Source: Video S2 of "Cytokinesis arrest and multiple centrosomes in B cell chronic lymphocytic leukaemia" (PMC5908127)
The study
The authors isolate CD19+ B cells from the blood of CLL patients and healthy donors and compare them by immunofluorescence, live imaging, and gene and protein expression, with a focus on cell division.

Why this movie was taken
It is part of a live imaging comparison of patient and donor cells. Freshly isolated human CD19+ B cells, here probably from a healthy donor and without a stated drug or knockdown, were co-cultured on CD40L feeder cells throughout imaging. Recordings in the study lasted 1 h each. The movie is a single greyscale panel that looks like transmitted light with relief contrast; no fluorescent marker is visible. No clock or scale bar is printed in the frames shown, and the frame interval is not given.

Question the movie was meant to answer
How do two neighbouring B cells move relative to each other over time, and are they joined or separate?

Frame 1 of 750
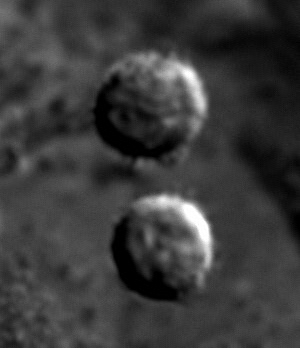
Two human B lymphocytes rest among the much flatter CD40L-expressing feeder cells, whose spread, granular cytoplasm probably forms the uneven background. In normal immunity, T helper cells supply CD40L. It engages CD40 on the B cell and signals through TRAF adaptors to NF-κB, supporting survival, growth, adhesion and, with other cues, division. The feeders stand in for that T cell help.

A B cell not crawling is kept round by its contractile actin cortex, and actin-based microvilli and ruffles probe its surroundings. Dividing cells also round up, and daughters can stay tethered by a thin intercellular bridge until abscission cuts it. The experiment therefore asks whether neighbours wander independently or move as if tied together, which a single frame cannot settle.

At the start both cells are rounded, with no broad leading edge or trailing uropod, so neither looks strongly polarized for migration. Their margins are finely rough, and the larger cell has a small protrusion facing its neighbour, perhaps a ruffle, a bleb or a bridge remnant. A gap of about a third of a cell diameter separates them and no continuous bridge crosses it, though a very thin or out-of-focus one could be missed. Neither cell shows a cleavage furrow, and whether they are sisters is unknown.

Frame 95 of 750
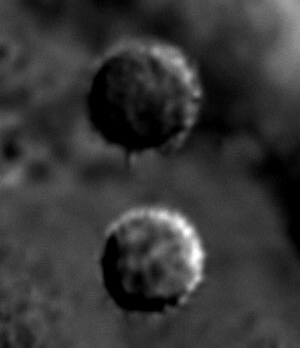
The two B cells are drifting apart while staying round, and their gap widens gradually from about a third to about half a cell diameter. Neither develops a leading edge or uropod, so this does not look like directed crawling. Weak adhesion, small cortical forces or feeder movement probably shift them; the neighbouring feeder region also changes.

Meanwhile their cortex is active. Fine spikes come and go around both cells, including one on the smaller cell pointing toward its neighbour and, now, a thin one on the larger cell pointing back. They are probably microvilli or filopodia, built by actin polymerization, through which B cells touch nearby surfaces. The present spike could also be a retraction fibre. It ends partway across the gap, and no bridge is visible. The first frame's protrusion does not persist in the same form, favouring a transient protrusion over a bridge remnant. Steady separation argues against a short, taut link, but a slack or out-of-focus tether remains possible.

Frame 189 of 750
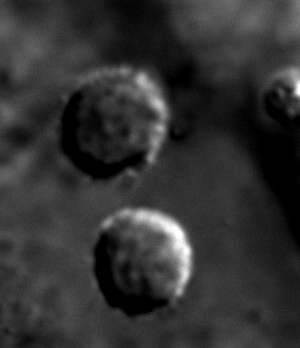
The two B cells reverse their separation and come closer, but not smoothly. Their gap narrows, widens again midway to a little over half a cell diameter, then closes to a little over a third, so the earlier "steady separation" was only one phase of a back-and-forth movement. The larger cell makes most of the final approach. It also slips sideways by about a quarter of a diameter, its partner by about half as much, while the feeder texture beside them stays nearly still, so drift of the field or feeder does not explain this. Both stay nearly round without a sustained leading edge or uropod, which argues against directed crawling. Weak, changing contacts with the feeders, cortical forces or fluid motion probably jostle them. A slack elastic tether could also draw them back, but the reversal alone cannot distinguish these.

The thin spike on the larger cell is lost early, favouring a transient filopodium or retraction fibre over a persistent bridge. The smaller cell briefly bears a knob on the side away from its neighbour, perhaps a bleb, and the larger cell now has a short protrusion facing the gap. No continuous link is visible. A third rounded body, perhaps another lymphocyte, appears nearby.

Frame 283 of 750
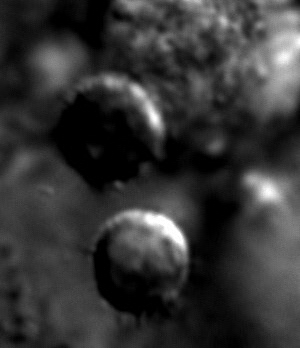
The two B cells edge closer while a feeder cell reorganizes beside them. Their gap narrows to roughly a quarter of a cell diameter and then holds between a quarter and a third. The larger cell again supplies most of the movement while its partner stays nearly in place. In the later part, a thick, coarsely granular mass, probably a feeder cell body or retracting margin, appears abruptly beside the larger B cell. That cell becomes slightly angular, perhaps from pressure or new adhesion, but its darkening may only reflect altered light paths and is not evidence of death.

Spikes keep turning over: the smaller cell bears several on its far side and flank, fitting actin-based probing or attachment to the feeder layer. The larger cell's gap-facing knobs appear, disappear and return without spanning the gap, so no bridge is visible. Its approach began before the mass appeared, so that mass alone cannot explain it. The third rounded body turns jagged and is no longer distinguishable once the granular mass appears where it lay; its changing outline leaves open whether it was a lymphocyte or feeder material.

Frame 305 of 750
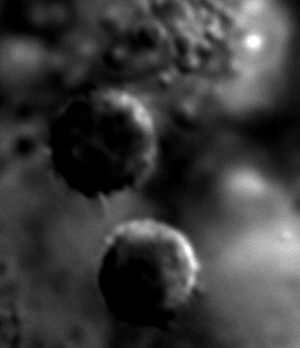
The two B cells keep nearly the same spacing while reshaping their surfaces, so the earlier approach has stalled. The larger cell shifts slightly toward its partner, which moves a little away late on, leaving the gap close to a third of a cell diameter. Neither keeps a leading edge, so jostling or weak adhesion still explains this better than directed crawling.

The smaller cell briefly becomes pear-shaped, extending a blunt foot on the side away from its neighbour and then largely drawing it back. This is probably cortical contraction pushing out a bleb, or a short-lived attachment to the feeder layer, rather than a stable uropod. The larger cell rounds up again with a finely spiked rim as the granular feeder material beside it recedes or leaves focus, so its angular shape was temporary.

A new thin spike from the larger cell now reaches well into the gap. Its far end fades before clear contact, so it could be a filopodium, a retraction fibre or part of a faint tether; only persistence could help separate these.

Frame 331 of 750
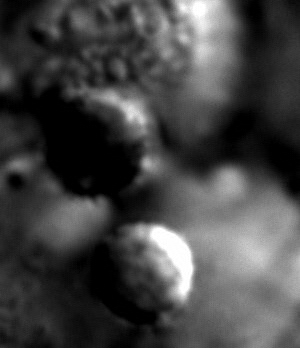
The feeder cell moves back against the larger B cell, so its earlier retreat was only temporary. Its coarse granules, probably vesicles and other organelles, come into focus and spread along that cell's far side until the two margins abut or overlap. The B cell loses its round outline and becomes angular again, repeating the earlier link between feeder approach and shape change. This strengthens the case for pressure or adhesion deforming a soft cortex. Such contact could let feeder CD40L engage CD40, but signalling is not visible here.

The B cells keep nearly the same spacing, both shifting slightly in the same direction. A shared substrate, fluid motion or field drift could explain this without a tether. The larger cell's long spike disappears early, favouring a transient filopodium or retraction fibre over a lasting bridge. The smaller cell stays round, briefly bearing a small flap and spikes on its far flank. The stronger light–dark shading on both cells is probably optical.

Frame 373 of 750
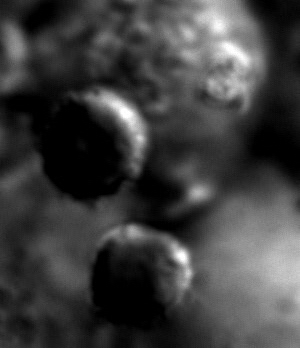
The larger B cell regains its round shape as the feeder cell shifts again, while the pair keeps nearly the same spacing. It first stays angular, with small knobs toward the gap, then rounds up as the feeder's granules recede or lose focus. Cortical actomyosin tension probably restores the sphere once local pressure or adhesion eases. Later the feeder's broad margin, carrying a coarse vesicle-like cluster, extends past this cell, yet the cell stays round. This qualifies the earlier link: apparent proximity alone does not deform it, and the feeder may lie at another height or adhere less.

The smaller B cell keeps turning over spikes on its far flank, then flattens slightly on the side facing the gap. A bright-tipped projection, probably a feeder process, lies nearby by then, but contact is unclear. No continuous bridge joins the B cells, and neither forms a sustained leading edge. Their steady spacing could reflect weak anchorage as readily as an unseen tether.

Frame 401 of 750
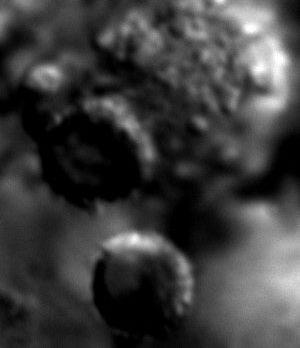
The feeder cell keeps remodelling and spreads farther along the larger B cell. Its granules fill more of the flank, and its outer margin changes form repeatedly, as vacuoles or ruffles probably would. A round vesicle or bleb also appears beside that B cell late on, of uncertain origin.

The larger B cell stays nearly round at first, then becomes broader and uneven on the feeder-facing side as the granules reach it. This again fits local pressure or adhesion deforming the cortex, though part of the feeder may overlie it. The smaller B cell, away from this contact, loses its flattened side and rounds up, so that dent was temporary.

Both B cells shift slightly the same way and keep their spacing, which shared substrate movement could explain. Short spikes briefly fringe the larger cell's gap-facing edge and the smaller cell's flank, probably actin-based, but none crosses the gap. The bright-tipped process near the gap fades, returns and moves without joining the two, which favours feeder material over a tether.

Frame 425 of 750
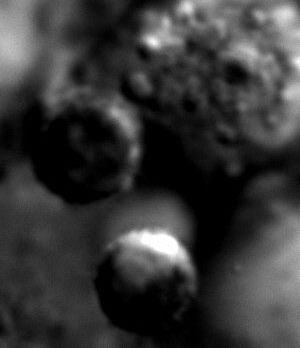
The feeder cell pulls back from the larger B cell, which relaxes from a flattened to a round outline. At first the feeder's granular body stays pressed along that flank, and the B cell's facing side is straightened. The granules then withdraw, a clear space opens between them, and the B cell rounds up as this happens. This again fits a soft, tense cortex recovering when pressure or adhesion eases. The withdrawing feeder margin breaks into coarser round bodies and pits, probably blebs or vacuoles, which could reflect remodelling or stress.

The round body seen earlier beside the larger B cell becomes a distinct sphere at its junction with the feeder, then loses its form and is gone, favouring a transient bleb or vesicle.

The gap between the B cells loosens slightly, by about a tenth of a diameter to a little over a third. The larger cell slips away from the withdrawing feeder instead of following it, so the feeder does not simply drag it. A small knob faces the gap midway and disappears without crossing. A hazy, rounded body shifts from the smaller cell's flank to its gap-facing side, so it is probably an out-of-focus cell or bleb and not a bridge.

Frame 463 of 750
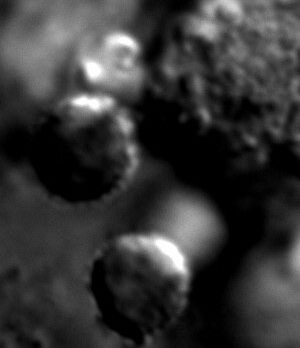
The larger B cell loses one feeder contact and apparently meets another. The granular feeder body draws farther off its flank. On the side away from its B cell neighbour, a bright body, a short-lived ring-like vesicle and finally a lobed mass appear in turn. This is probably a remodelling feeder process or blebs, though debris is possible. The B cell's adjoining cap becomes flattened and bright, again suggesting local pressure or adhesion, although overlap could mimic it.

The smaller B cell roughens, with short spikes along its far flank, probably actin-based. The hazy rounded body beside it continues sideways around its margin, as an out-of-focus cell or bleb would, without joining the pair.

The B cells move little, and their gap stays a little over a third of a diameter, keeping the slight loosening that came as the feeder withdrew. No bridge is visible, though a slack tether remains possible.

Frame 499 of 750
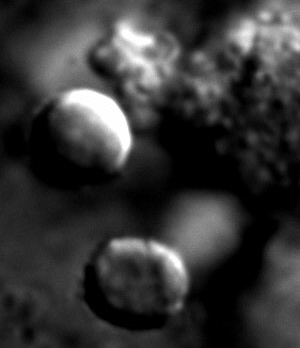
The B cells separate further, their gap widening from over a third to about half a cell diameter. The larger cell moves away slightly and the smaller shortens along the axis facing it, so shape change contributes as well as displacement. Neither forms a leading edge, and no bridge is visible. Repeated loosening weakens the case for a short link, but not for a slack tether.

The lobed mass briefly presses against the larger cell's cap, where the outline flattens, then draws off, and the cell becomes round. It ends up apparently continuous with the granular feeder body, so a remodelling feeder process now looks likelier than debris.

Both B cells lose most of their visible spikes. They may be retracting microvilli as cortical actin reorganizes, but a focus shift could also smooth their margins. The smaller cell becomes a flattened oval with a tiny notch facing the gap; this is probably a surface fold or local contraction, and is not enough to call a cleavage furrow.

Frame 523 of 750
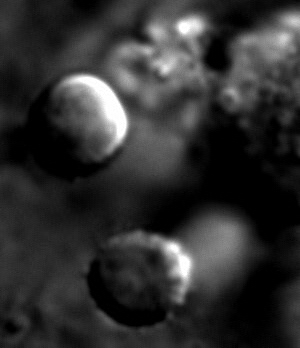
The smaller B cell rebuilds a rough surface while its neighbour stays smooth. Its gap-facing notch is lost early and it rounds up, so the notch was a passing fold or contraction, not an advancing cleavage furrow. Short knobs and ruffles then return, changing from moment to moment, and finally scallop the gap-facing margin and the flank beside the hazy rounded body. Actin-driven protrusion probably produces them; contact with that body could contribute but is unproven. The larger cell's smoothness may reflect a quieter cortex or a different focal height.

The separation continues. The larger cell moves away from its partner and the gap peaks near two-thirds of a diameter midway, then settles close to 0.6. The smaller cell follows only slightly, so shared drift cannot account for the widening, and no bridge is visible.

The feeder-like mass first draws off the larger cell, then sends rounded, vesicle-like lobes back toward it. A dark cleft opens between much of this mass and the granular feeder body, making my earlier continuity less certain: it may be a blebbing process, fragment or separate cell.

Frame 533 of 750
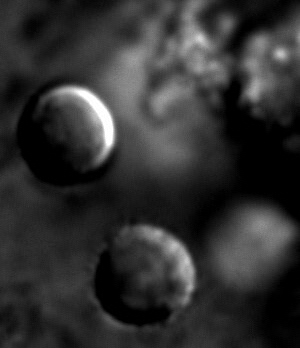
The two B cells now move independently, and both end nearly round. The larger one first nudges toward its partner, then shifts sideways away from the feeder, while the smaller creeps slightly the opposite way. Shared drift cannot explain that divergence. Their gap still ends a little over half a diameter, so they slide past rather than separate further; a rigid link is unlikely, but a slack tether is not excluded.

The smaller cell exchanges coarse ruffles for a finer, rough fringe after two short spikes come and go, probably through rapid actin turnover. The hazy rounded body draws off, opening a clear space, but the ruffles begin to subside before this is complete, so lost contact alone may not explain the calming.

The feeder-like mass withdraws its lobes as the larger cell rounds up, then forms a blunt, finger-like lobe that stops short of it. Material briefly spans the cleft to the granular feeder body before the cleft reopens, making a remodelling feeder process plausible again.

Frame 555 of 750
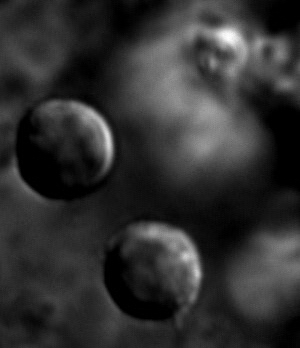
The two B cells swing apart and then come back together. After a brief nudge toward its partner, the larger cell moves away and the gap widens to about three-quarters of a diameter, the widest yet. Both cells then converge, mostly at the end, leaving it near half. Neither forms a leading edge, and no bridge is visible. Loose anchorage, cortical forces or fluid motion probably explain the swing. Elastic recoil of a slack, unseen tether could also cause the return, but would have to allow this wider gap.

As the smaller cell edges toward its partner, its fine spikes subside and a thin tail appears on its far side. This is probably a retraction fibre left at an old attachment, or a new filopodium; pointing away, it cannot join the pair.

The feeder-like mass turns its finger-like lobe into a vesicle-filled knob, then retreats from the larger cell as a changing cluster of granules and round bodies. This fits blebbing and membrane remodelling. The larger cell stays round without that contact.

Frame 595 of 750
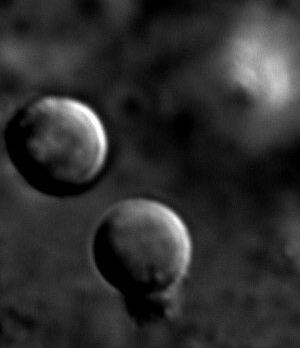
The smaller B cell polarizes and moves toward its partner, the first sustained polarity in this movie. Its margin is briefly spiky all round, then the side facing the partner smooths while rough projections persist at the opposite pole. That pole bulges, then narrows into a ragged, necked tail resembling a uropod. In migrating lymphocytes, microvilli and ERM proteins gather at such a rear while RhoA-driven myosin contracts it; a similar process is probable here. The tail's end stays almost in place as the body advances, suggesting that it is anchored to the feeder layer. Its ragged surface and small size fit a simple bleb or symmetrical cleavage poorly.

The gap closes to about a third of a diameter although the larger, still round cell shifts slightly away. Self-driven crawling therefore now seems plausible for the smaller cell, weakening my earlier emphasis on passive jostling. No bridge is visible, but pull from an unseen tether against the anchored tail remains possible. The feeder-like mass withdraws and blurs, so it is unlikely to be pushing the smaller cell.

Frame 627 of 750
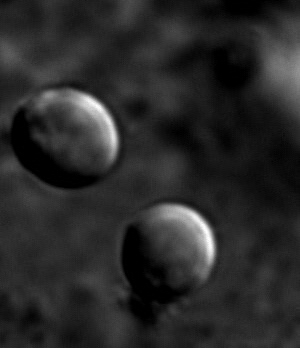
The smaller B cell stops advancing on its partner and swings sideways around its tail. The body first settles back over the tail, shortening its neck, then shifts to one side while the ragged tip stays nearly in place. This strengthens the case that the tail is anchored to the feeder layer, probably by adhesive microvilli or retraction fibres. By the end it looks frayed and less necked, so contraction or loosening adhesion may be drawing it in. The earlier approach now looks more like wandering on an anchor than sustained crawling toward the neighbour.

The larger cell briefly points a sharp knob at the gap, loses it, shows a small flap and then smooths as it becomes slightly oval. These are probably short-lived actin protrusions; none spans the gap.

The gap widens from about a third to half a diameter, mostly late. No bridge is visible, and pivoting away makes pull from a taut tether a poor explanation, though a slack one remains possible. The feeder-like mass keeps forming round bodies as it retreats.

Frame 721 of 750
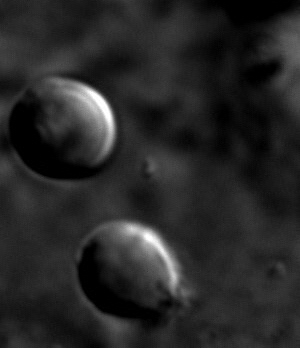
The smaller B cell keeps its uropod-like tail but turns it, and its rounded body moves by roughly 0.4 of a cell diameter, mostly sideways and partly away from its partner. The tail first narrows to a short neck, then spreads into several ragged projections nearer the opposite flank. Once there it stays almost in place while the body stretches into a pear shape. Adhesive microvilli or retraction fibres have probably shifted or re-formed their attachment, so my fixed-anchor picture was too simple. The cell's front roughens briefly, then smooths, leaving projections concentrated at the rear. This lasting polarity suggests actomyosin-driven movement, although no flat leading edge is visible.

The larger cell rounds up and swings twice. It drifts off, comes partly back so that the gap briefly narrows to under half a diameter, then moves away again as the smaller cell also recedes. The gap opens to about three-quarters and stays there for a while, before closing to about half, mainly through the larger cell's return. The smaller cell's route skirts its partner rather than approaching it, which favours independent movement. No bridge is visible, but a slack or out-of-focus tether still cannot be excluded.

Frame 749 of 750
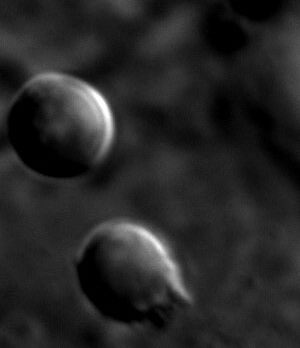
The smaller B cell keeps its polarity but rebuilds its rear, while the pair holds a gap a little over half a diameter. Its narrow tail first broadens into a ragged rear with several knobs; late on, the cell margin draws out into a smooth, tapered point on one side of it. Myosin contraction probably gathers the rear while an adhesion to the feeder layer holds that point back, although a new protrusion could look similar. The front roughens briefly and then smooths, as in the previous interval, so projections again concentrate at the rear, fitting a uropod.

The larger cell stays rounded and smooth. Both cells rock sideways together and then return, the smaller one farther. The feeder texture beneath them does not follow, so field drift is a poor explanation; fluid motion, rocking on local attachments or coincidence could explain it, and a faint link is not ruled out.

The recording closes without a visible bridge. The pair's earlier divergent movements, and a tail repeatedly pointing away from the partner, favour two separate, loosely anchored cells. A slack or out-of-focus tether cannot be excluded, and whether they are sisters remains unknown.

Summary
Two B lymphocytes sit loosely on CD40L feeder cells, which stand in for T cell help. Actomyosin tension probably keeps a resting B cell round, while actin spikes and ruffles probe around it. From frames 1 to about 425 both cells stay nearly round and shift back and forth as spikes turn over, and over the whole movie the larger one also slips sideways by about 0.8 of a diameter. It becomes angular or flattened when a granular feeder cell reaches it (about 283, 331 and 401–425) and rounds up when that material recedes, usually but not always in step with contact. The gap widens to about half a diameter (95), narrows to about a quarter (near 250) and stays near 0.3 until 401. It then loosens to about half by 499 and swings to about three-quarters before 555. The smaller cell then polarizes (555–595), forms a uropod-like tail, pivots around it (627), and moves sideways as the tail shifts (721). At 749 it is still polarized beside a round, smooth neighbour. Time is given in frames because the interval is unknown.

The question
The movie answers this partly. The two B cells move largely independently: their gap repeatedly narrows and widens, between about a quarter and three-quarters of a diameter (near 250, 547 and 675–711), and they diverge at 499–533. The smaller cell approaches at 555–595, then pivots away and skirts its partner (595–721). Their movements are only weakly correlated overall. Late on they tend to shift sideways together but in opposite directions along the other axis. The feeder texture does not follow their joint shift at 721–749, so field drift does not explain it and its cause is open. Spikes enter the gap (95, 305) but vanish, and no line recurs across it, so the cells look separate; strong shading at 301–399 makes that stretch less certain. A slack, thin or out-of-focus tether cannot be excluded. In the companion recording another pair also moves without correlation, from near contact to a gap of about 0.4 of a diameter, so these two clips alone do not separate donor from patient behaviour. Neither cell visibly divides, and sisterhood and donor or patient origin are not shown.

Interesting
First, the smaller cell gains a lasting rear tail by about frame 595 while its neighbour stays round. This could be a uropod forming at a shifting anchor; I am fairly confident of polarity, less of uropod identity. A fraction of cultured CLL cells also polarizes spontaneously [PMC7010256], so the tail does not reveal whether the cell is from a donor or a patient. Imaging F-actin, phospho-ERM, CD44 and active myosin, with ROCK or myosin inhibition, would test it.

Second, the larger cell turns from finely spiked (1–463) to smooth (from about 471), while the smaller cell is still rough at 535. It may have lost microvilli through ERM inactivation, but a focal change could contribute, so confidence is low to moderate. Z-stacks with a membrane label and an ERM reporter would separate these.

Third, the larger cell deforms reversibly near feeder material, suggesting a soft cortex under pressure or adhesion. The repeated association is moderately convincing, but overlap is possible and CD40 signalling is unseen. Confocal imaging with CD40 and calcium or NF-κB reporters, comparing CD40L-negative feeders, could test whether contact deforms or signals to the cell.

